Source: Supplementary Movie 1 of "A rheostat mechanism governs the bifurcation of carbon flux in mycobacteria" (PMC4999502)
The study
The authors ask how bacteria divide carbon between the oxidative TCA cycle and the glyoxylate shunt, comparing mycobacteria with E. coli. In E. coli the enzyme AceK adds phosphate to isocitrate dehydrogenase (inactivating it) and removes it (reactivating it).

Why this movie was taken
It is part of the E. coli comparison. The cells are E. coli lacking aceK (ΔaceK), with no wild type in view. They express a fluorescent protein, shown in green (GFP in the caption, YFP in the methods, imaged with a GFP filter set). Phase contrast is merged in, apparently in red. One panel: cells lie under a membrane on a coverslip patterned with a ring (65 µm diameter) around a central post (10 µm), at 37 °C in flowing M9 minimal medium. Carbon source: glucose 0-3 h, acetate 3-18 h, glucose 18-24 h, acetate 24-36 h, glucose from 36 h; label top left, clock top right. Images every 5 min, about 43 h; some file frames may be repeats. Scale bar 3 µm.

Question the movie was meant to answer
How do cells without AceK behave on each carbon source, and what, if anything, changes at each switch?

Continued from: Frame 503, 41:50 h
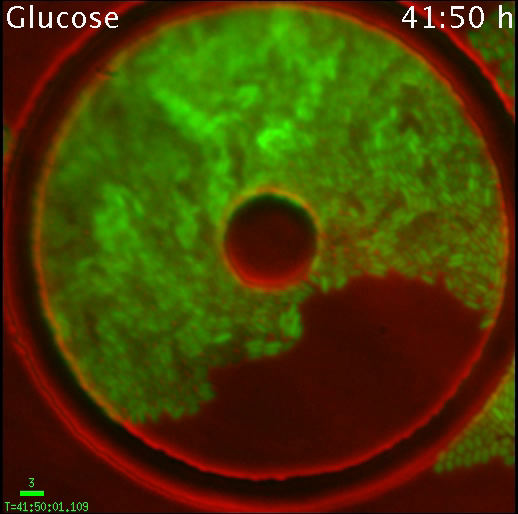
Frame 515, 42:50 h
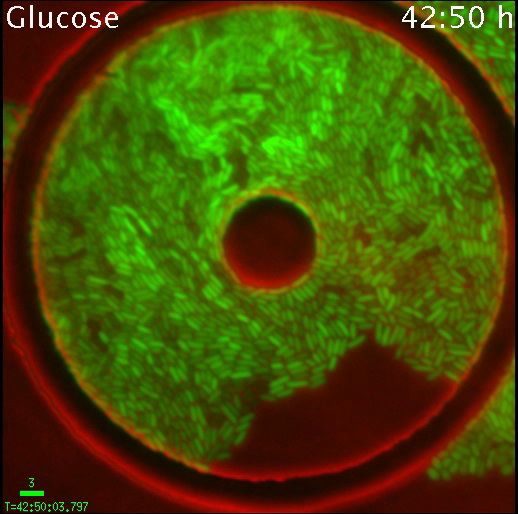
The ΔaceK cells keep growing on glucose about two hours after the label changed. The sheet pushes steadily behind the post, and roughly 40% of the sector still open at 41:50 is now filled. At 42:00 the front is already lined with clear rods of about 2-2.5 µm, longer than the stubby cells of the acetate phase, and by 42:50 typical length has crept up only a little further, by perhaps 5-10%. In E. coli, a richer carbon source typically raises mass growth before division catches up, giving longer cells. This mirrors the first return to glucose and fits ICD that is already active, with glycolysis again supplying PEP.

Cells near the front move farthest, while bright clusters deeper in the sheet drift only slightly, as expected when pushes from many growing cells add up toward the free edge. Total area rises by about 22% in the hour, a doubling time near 3.5 h: about twice the rate on acetate, but far below hourly doubling. Compression, overlapping layers or nutrient limits in the crowded chamber may explain this; the frames cannot separate them.

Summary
E. coli on acetate must share isocitrate between ICD, which burns carbon, and isocitrate lyase, which saves it through the glyoxylate shunt. Without AceK, ICD should stay active and starve the lyase. By the frame labels, the cells grew on glucose until 03:55-04:00, after an initial lag. On acetate, growth and reporter accumulation stopped by about 04:25-04:55, while two groups divided into short, nearly round cells, mostly by 04:55 with stragglers until about 07:40. Slow growth returned on acetate from about 14:00-15:00 in all three groups, doubling every 4-6 h by 17:40-19:30, perhaps as lyase or isocitrate accumulated; a few round cells stayed dormant. Glucose (19:35 to 23:10) woke these too, restored rods and brought doubling to roughly 1-1.3 h. Growth stopped again around 24:00, apart from continuing divisions and a few slowly lengthening cells. All groups resumed from about 31:00-31:30, first filling internal gaps, then spreading from about 36:15-36:45 with a doubling time of about 7-8 h. Glucose (about 40:45) roughly doubled the growth rate, and by 42:50 the cells had filled most of the ring. I saw no widespread lysis. Enzyme activities were never visible.

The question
Largely answered for behaviour, not for cause. ΔaceK cells grow on glucose, arrest within about an hour of each acetate switch (04:00; 23:10) and speed up within about an hour of each glucose switch (19:35; 40:45). They also resume growth on acetate, after about 10-11 h the first time and about 8 h the second, so AceK is not strictly required. The label times differ from the stated schedule by up to about five hours, but the labels fit better: abrupt stage or focus shifts come within about ten minutes of the first three label changes, the second arrest begins before or at the scheduled 24 h switch, and expansion after the scheduled 36 h glucose switch kept an acetate-like rate until the label changed. Both recoveries on acetate also began before the next scheduled glucose switch. The final glucose switch met cells already growing, so it tests rescue little. Most wild-type cells also stop growing after a glucose-to-acetate shift (PMC4299493), so without wild type or ICD measurements the lag cannot be attributed to losing AceK.

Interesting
First, cells kept dividing as growth failed after both acetate switches, shrinking to short cells that later became rods again on glucose. Committed cell cycles probably finish without new mass; part of the wild-type population does the same (PMC4299493). I am confident of the shrinkage, less of the cause; DNA and FtsZ reporters would test it.

Second, after about 3.5 h on glucose the second lag was some 2-3 h shorter than the first. Acetate enzymes only partly diluted or repressed could leave a short memory, but crowding differed and there is one comparison. Confidence is low. Varying the glucose interval while following a lyase (AceA) reporter, with wild type alongside, would test it.

Third, neighbours in one group differed sharply. At least two round cells did nothing through five hours of acetate regrowth around them, then elongated about an hour after glucose returned. On glucose, a few rods stayed undivided and grew very bright, and one bright rod in the separate group was among the first to lengthen in the second acetate phase. Smaller reserves or a bistable metabolic state might hold cells dormant, and slow growth on glucose might ease the switch to acetate, but these are a handful of cells. Tracking many lineages, relating size, brightness and growth rate at the switch to each cell's lag, would test it.

